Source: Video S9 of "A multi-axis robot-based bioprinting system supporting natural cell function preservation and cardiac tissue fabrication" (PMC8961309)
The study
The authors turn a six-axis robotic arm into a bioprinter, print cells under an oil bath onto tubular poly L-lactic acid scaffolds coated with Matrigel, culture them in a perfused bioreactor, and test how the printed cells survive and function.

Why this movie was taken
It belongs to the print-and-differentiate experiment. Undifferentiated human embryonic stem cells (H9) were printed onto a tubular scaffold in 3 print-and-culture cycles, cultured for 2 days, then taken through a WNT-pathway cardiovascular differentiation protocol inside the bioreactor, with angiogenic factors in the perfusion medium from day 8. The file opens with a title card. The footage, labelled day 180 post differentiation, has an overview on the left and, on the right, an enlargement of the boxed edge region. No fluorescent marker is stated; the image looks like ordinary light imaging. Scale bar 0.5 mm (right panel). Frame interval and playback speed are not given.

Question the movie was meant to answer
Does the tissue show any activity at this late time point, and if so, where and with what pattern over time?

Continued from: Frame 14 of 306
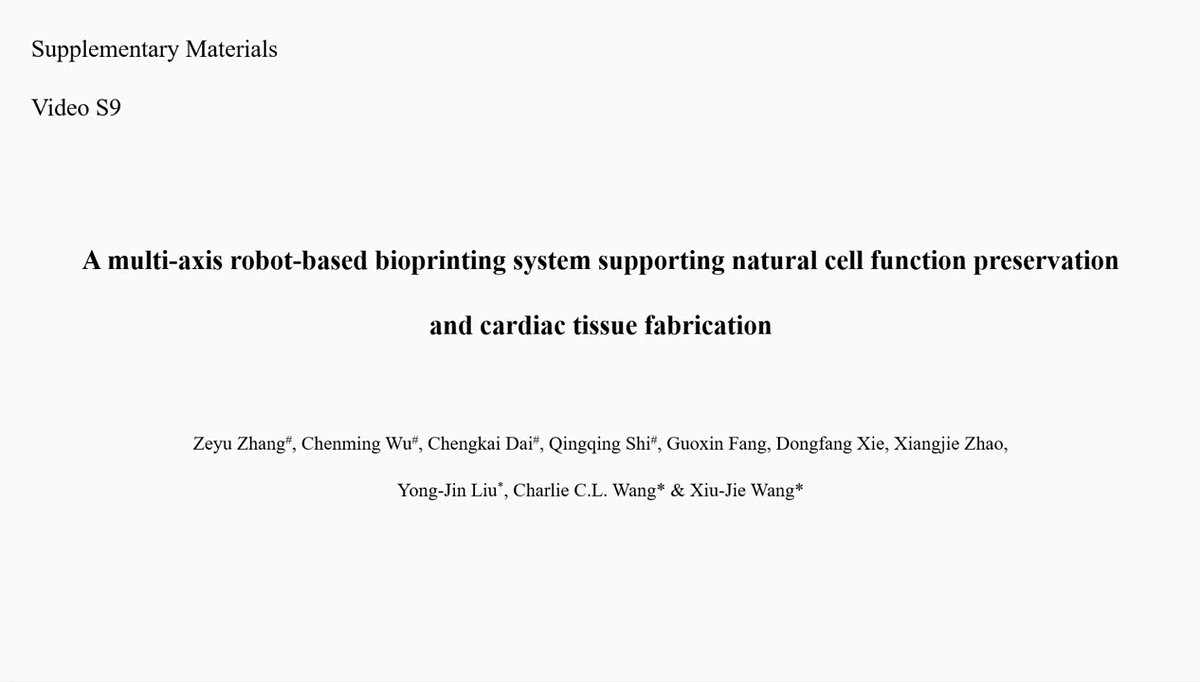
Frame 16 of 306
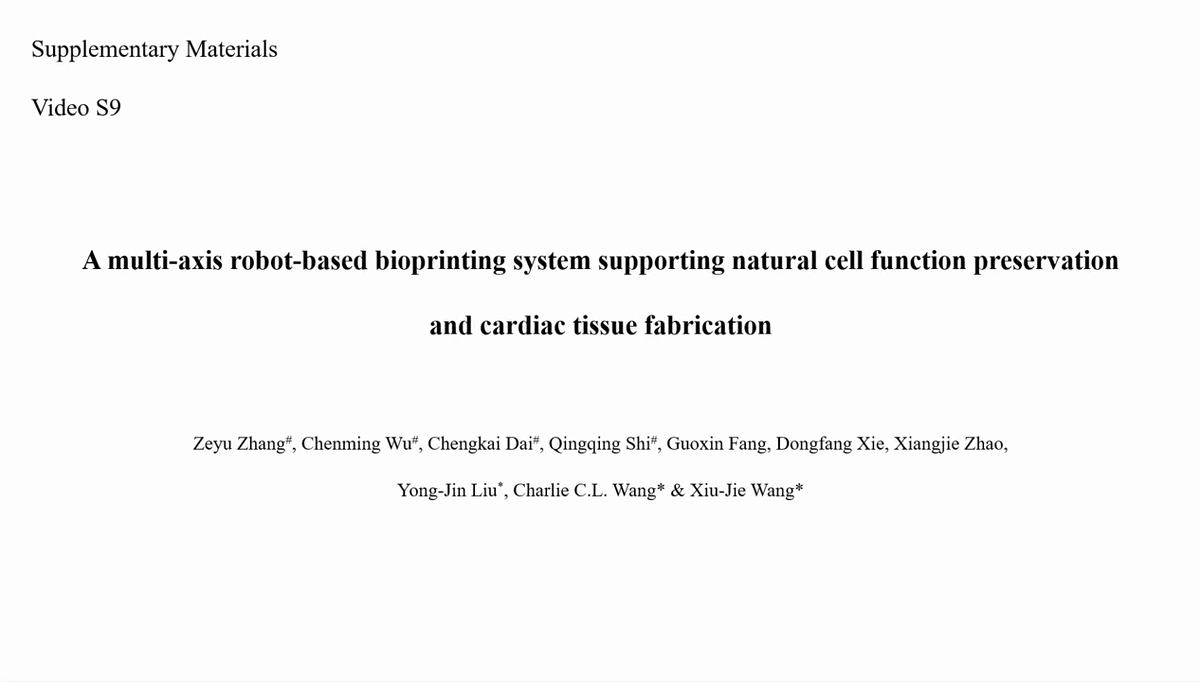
The day 180 tissue is still out of view, so its cells have shown neither contraction nor quiescence over this interval. The title card has simply reached full brightness and is holding, which says nothing about the biology.

One point not yet raised is what repeated beating would say about the cells' energy supply. In cardiac muscle generally, ATP is needed for myosin to release actin, for SERCA to clear calcium and for the sodium-potassium pump to maintain the membrane gradients. If the edge shortens and then fully relaxes over several cycles, the cells producing that force must still be making ATP, so the movement would be evidence of living metabolism as well as excitability. Incomplete relaxation could suggest slow calcium removal or energy shortage, but stiff matrix could look similar in unlabelled footage.

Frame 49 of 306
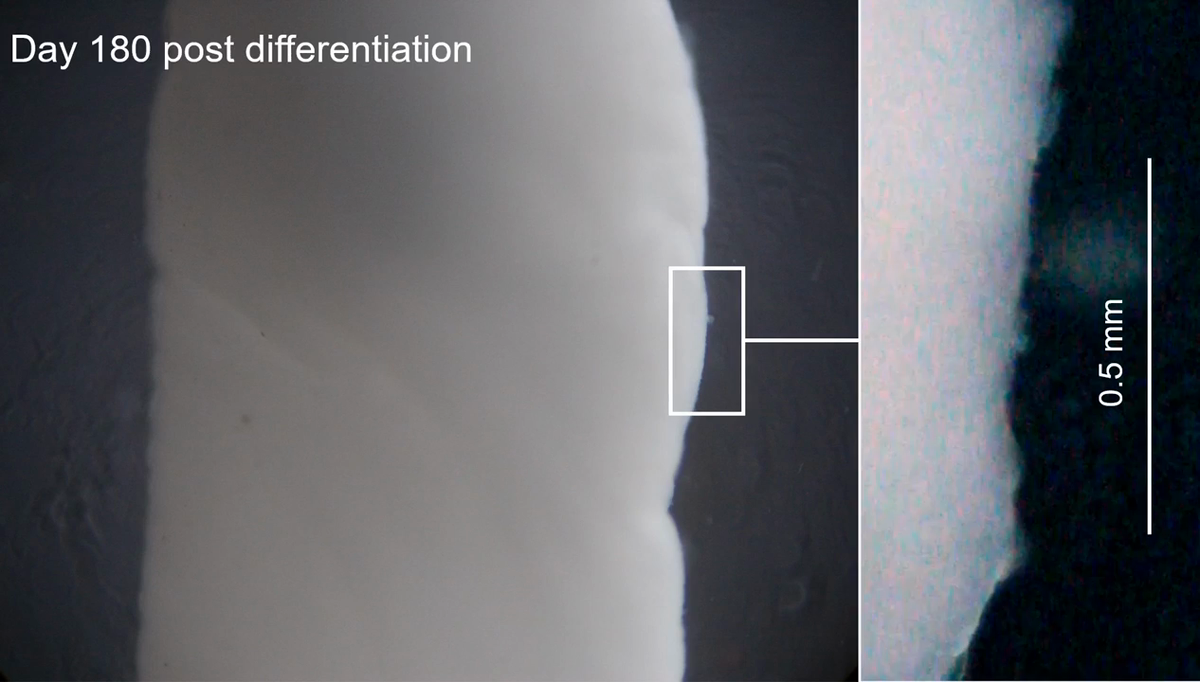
The construct is in view for the first time, at day 180: a continuous, opaque body, by the scale bar probably 3 to 4 mm across, with no obvious breaks. Its opacity fits densely packed cells and matrix scattering light, but the polymer tube scatters too, so the unlabelled image cannot show how much of this bulk is living tissue. The margin bulges gently between shallow notches, and the enlarged edge is finely uneven, with small translucent fringes. Probably these are cells and secreted matrix built up over the scaffold, although uneven coating or loose debris could look similar.

At this width, cells deep in the wall would need supply from the lumen, the outer medium or vessels, and none of these routes can be seen. The fringes are a likely place for softer, less restrained tissue. Because this is the first view of the construct, no displacement can be judged yet, and contraction remains untested.

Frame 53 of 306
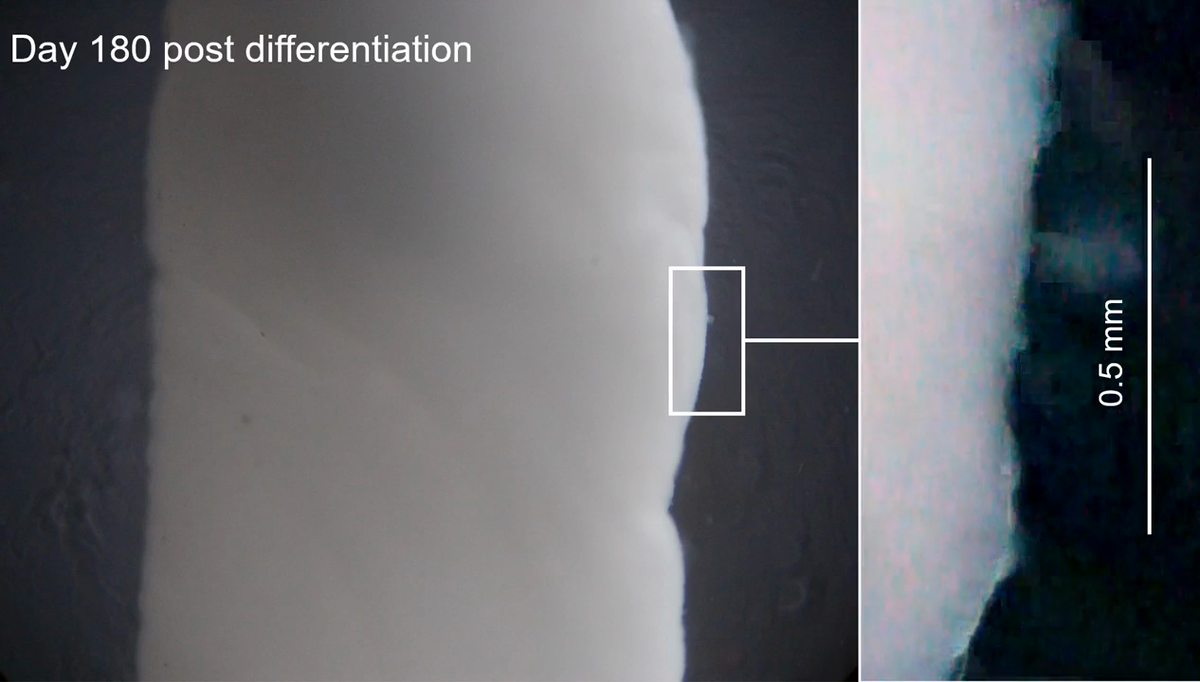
The tissue's activity cannot yet be judged, because blocky compression breaks up the enlarged margin over this short interval and could hide or imitate a movement of a few micrometres. The hollow, the bulge and the corner below can still be recognised, but small apparent shifts here are not evidence of shortening.

The overview beside it is no help: the construct there is unchanged down to its finest grain while the enlargement flickers, so it is a still picture. Its steadiness cannot exclude sway of the whole construct, and any test of contraction has to come from the enlarged edge alone.

The cells could be in the pause between beats, when in other work cytosolic calcium is low and troponin-tropomyosin blocks most myosin binding, or they could be electrically silent, lost, or held by the stiff tube. This interval does not separate these.

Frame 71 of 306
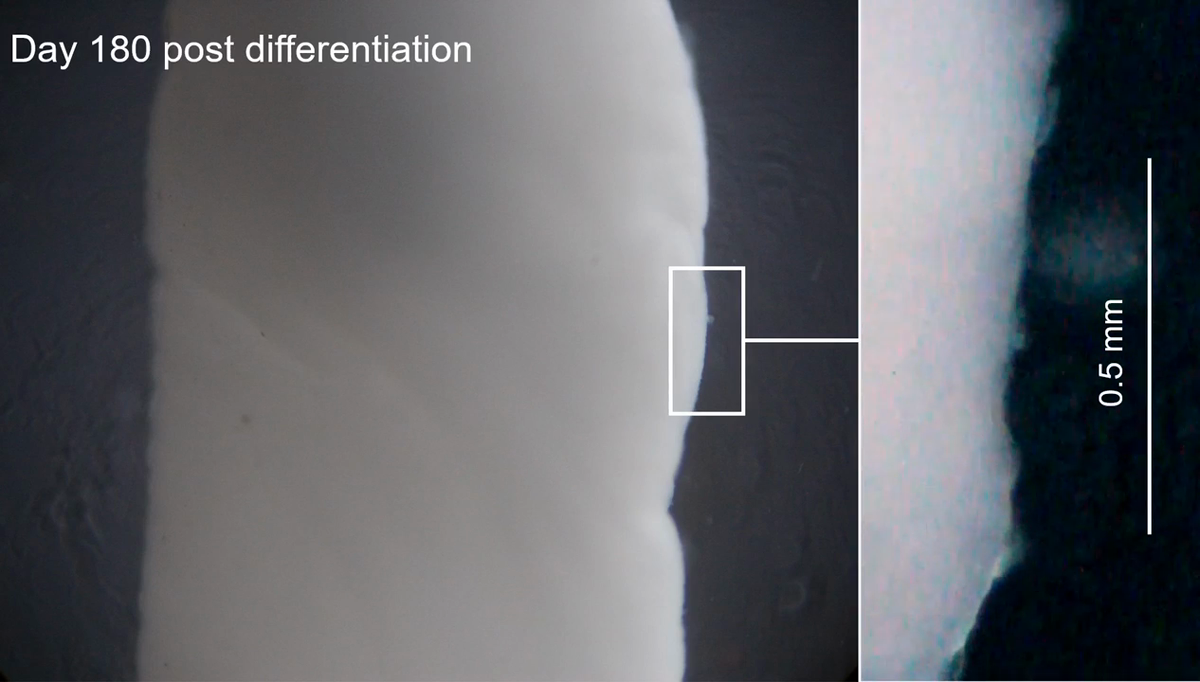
The tissue edge is at rest. Once the blocky compression clears near frame 60, the flap, the small tuft, the hollow and the corner below keep their positions to within about a micrometre up to frame 71. The small jump as the picture clears is an encoding change, so it is not a contraction. The overview remains a still and says nothing about the rest of the construct.

The sharper view shows a thin translucent flap and small tufts standing out from the opaque body, probably cells or loosely held matrix. Being soft, they should be swayed easily by moving medium, so their steadiness argues against noticeable flow here.

This rest fits cardiomyocytes between beats. In other stem-cell-derived cardiomyocytes, slow diastolic depolarisation can take a second or more, and cooling lengthens it. About a dozen clear frames are too few to separate such a pause from silence, cell loss or restraint by the tube.

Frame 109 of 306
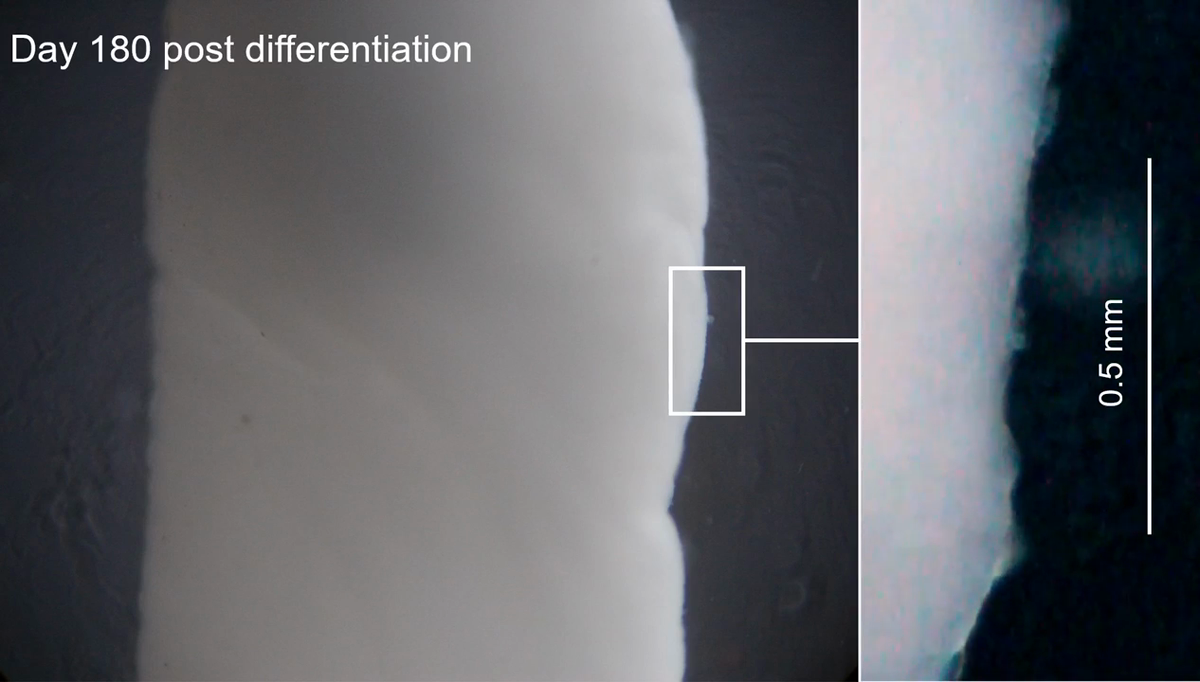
The tissue beats. After resting, the whole enlarged margin swells outward from about frame 73, peaks near frame 76, is half relaxed by about frame 81 and has almost returned by frame 90. The tuft moves about 5 micrometres and the flap and corner 8 to 10. All parts start within about a frame of each other.

This is deformation, because rigid sway would keep the landmarks' spacing: the flap and corner move apart by about 13 micrometres along the margin, or 2 percent, while hazy light in the medium beside it stays put. The visible edge is therefore stretched and pushed out. Probably sarcomeres shorten deeper in the wall or in another direction, and tissue of nearly constant volume bulges here, although tilting toward the lens could contribute.

A fast rise and slower, tailing return fit a cardiomyocyte twitch, in which calcium release is quick, and SERCA uptake and matrix recoil take longer. It is unlike the sustained tightening expected of smooth muscle. One beat cannot give a rhythm, and the overview, being a still, cannot show how far it spreads.

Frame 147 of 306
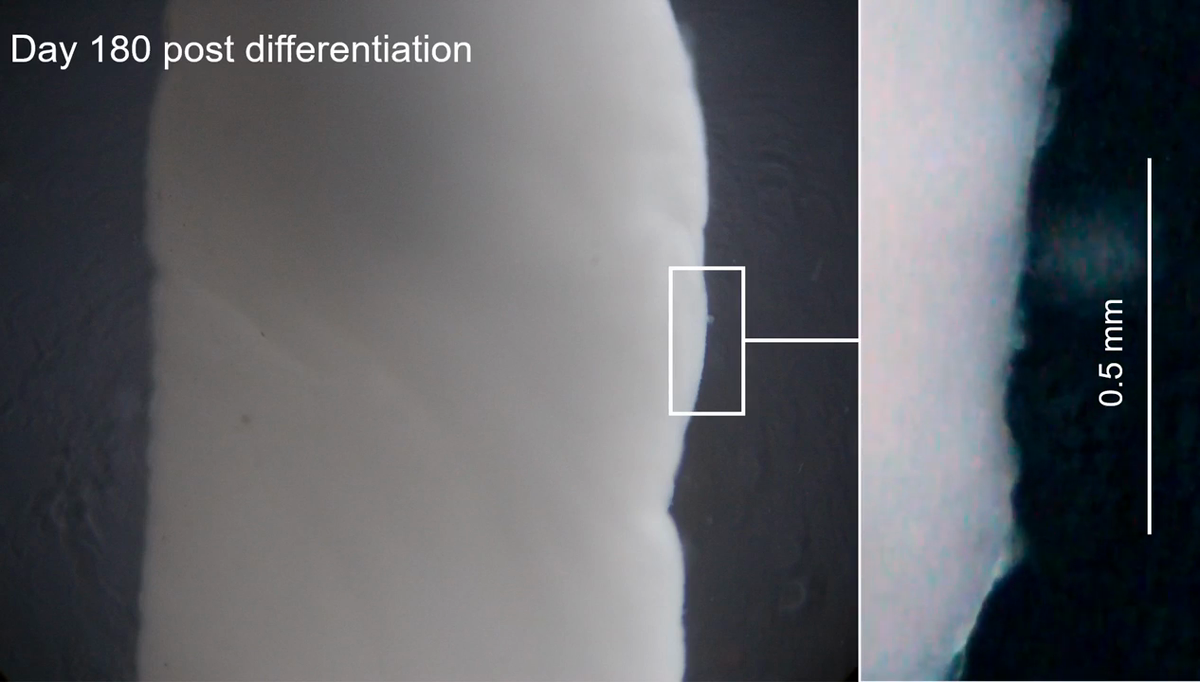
The tissue beats again, so the first contraction was not a single twitch. The enlarged margin stays at rest until about frame 126, swells outward to a peak near frame 130, is half relaxed by frame 135 and lies within about 2 micrometres of rest by frame 147. The second beat starts 53 frames after the first, which gives the first interval.

The form repeats closely. The corner moves about 9 micrometres and the tuft about 5, away from each other, and the flap and corner separate by about 14 micrometres before closing up again. The same size and pattern suggest that the same coupled cells are recruited each time, probably by one pacemaking site acting through gap junctions, and that the same matrix and scaffold shape the movement.

Full return between beats means that relaxation works: calcium is removed, cross-bridges detach and stretched matrix recoils, all of which need living cells making ATP. Cardiomyocytes are the best explanation, though troponin staining would be needed to identify them.

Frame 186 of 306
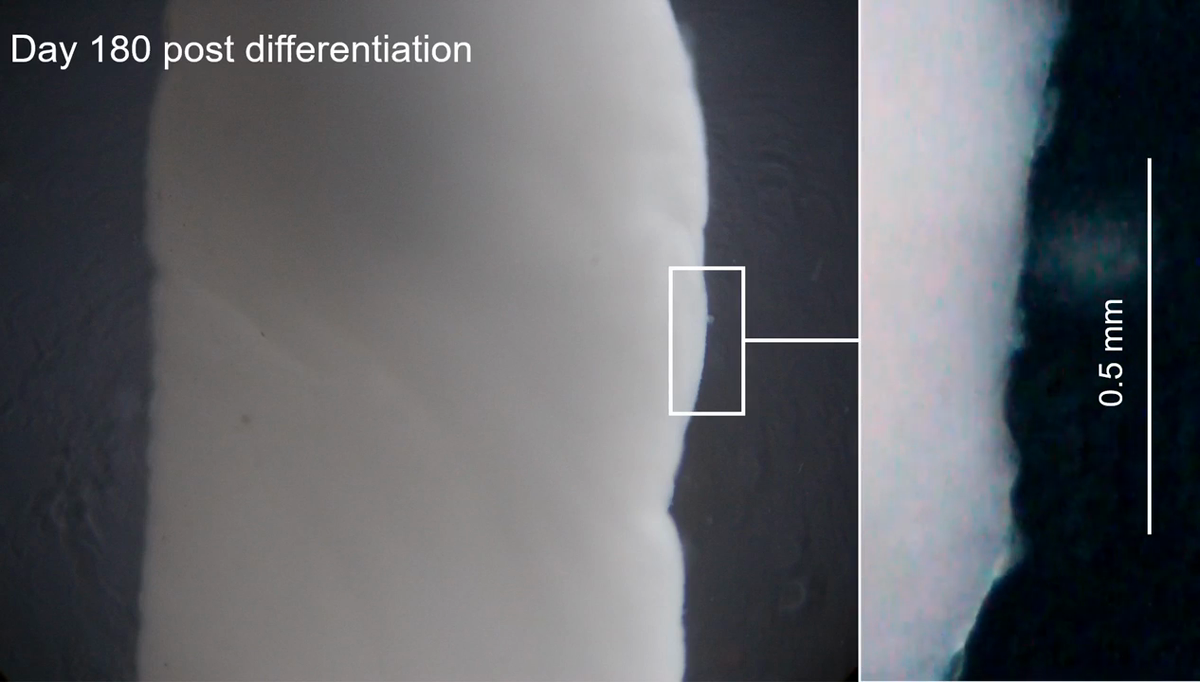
The tissue rests through the whole interval. The margin settles inward by about a micrometre or less as the previous relaxation tails off, and nothing resembling the 5 to 10 micrometre swelling of a beat occurs. The landmarks keep their resting spacing.

This silence is informative because the first two beats were 53 frames apart, so another was due near frame 180, and by frame 186 it has not come. Either the pacemaking cells have slowed or failed to reach threshold, or they fired and the impulse did not reach this part of the wall. In the sinoatrial node, fibrosis that weakens coupling between pacemaker and muscle can cause such exit block and long pauses (PMC4325882), and stromal cells or matrix might act similarly here, but that is a guess.

The edge also shows no sustained contracture, which calcium overload or ATP loss can cause in other cardiac tissue. The cells are therefore probably relaxed while not beating.

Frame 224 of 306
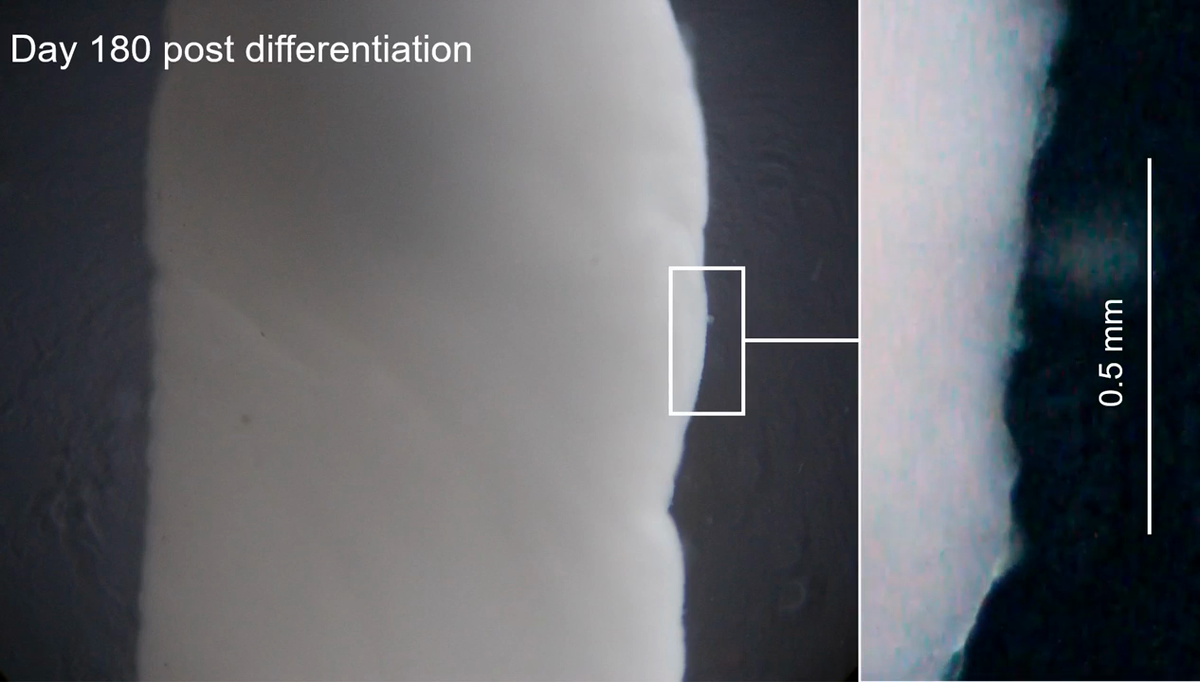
The tissue is still in its pause. The margin makes no excursion above about a micrometre, and by frame 224 almost 100 frames have passed since the last beat began, nearly twice the only interval measured so far. The slight smoothing and sharpening of the hollow and bulge is flicker, as the landmarks do not spread apart.

The edge continues to settle inward very slightly, by less than a micrometre. This could be the last of a slow diastolic relaxation, as residual calcium is cleared and stretched matrix creeps back, although slow drift of the sample would look similar.

One expected beat has therefore been missed, and what remains open is whether activity has stopped or is only delayed. A pacemaker reset by slowing could resume at any time, whereas one still firing behind a conduction block should be seen again close to a whole number of intervals after the last beat. The time of the next beat, if there is one, will help separate these.

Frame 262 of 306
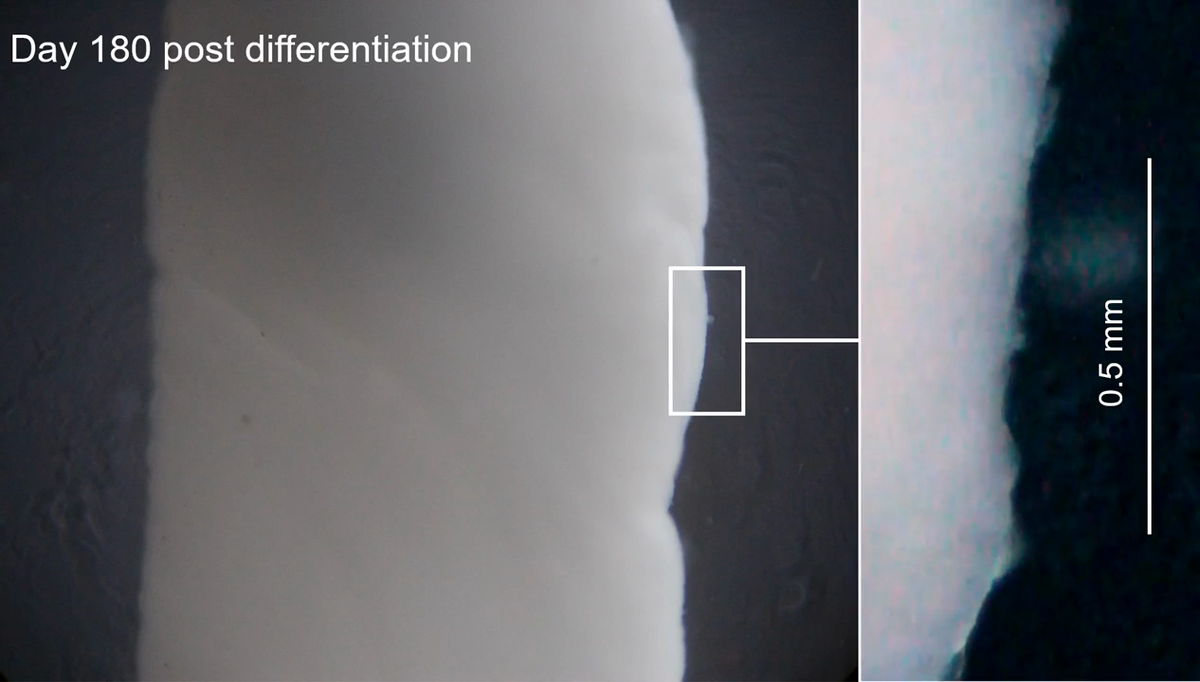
The tissue resumes beating after its long pause. The enlarged margin swells outward from about frame 237, peaks near frame 241, is half relaxed by about frame 245 and is close to rest by frame 262. The landmarks spread as before, with the flap and corner parting by about 13 micrometres, so the whole enlarged stretch takes part, and not just the bulge and corner.

This beat starts about 111 frames after the previous one, close to twice the earlier interval of 53. That favours one dropped beat in an otherwise steady rhythm, probably a pacemaker that kept time while one impulse failed to fire the muscle, over a pacemaker that simply stopped and restarted. With a single pause, chance timing cannot be excluded.

The beat is no larger than those before the pause. In adult cardiac muscle a long rest can load the sarcoplasmic reticulum and strengthen the next beat; its absence could reflect immature calcium stores or movement limited by the stiff tube.

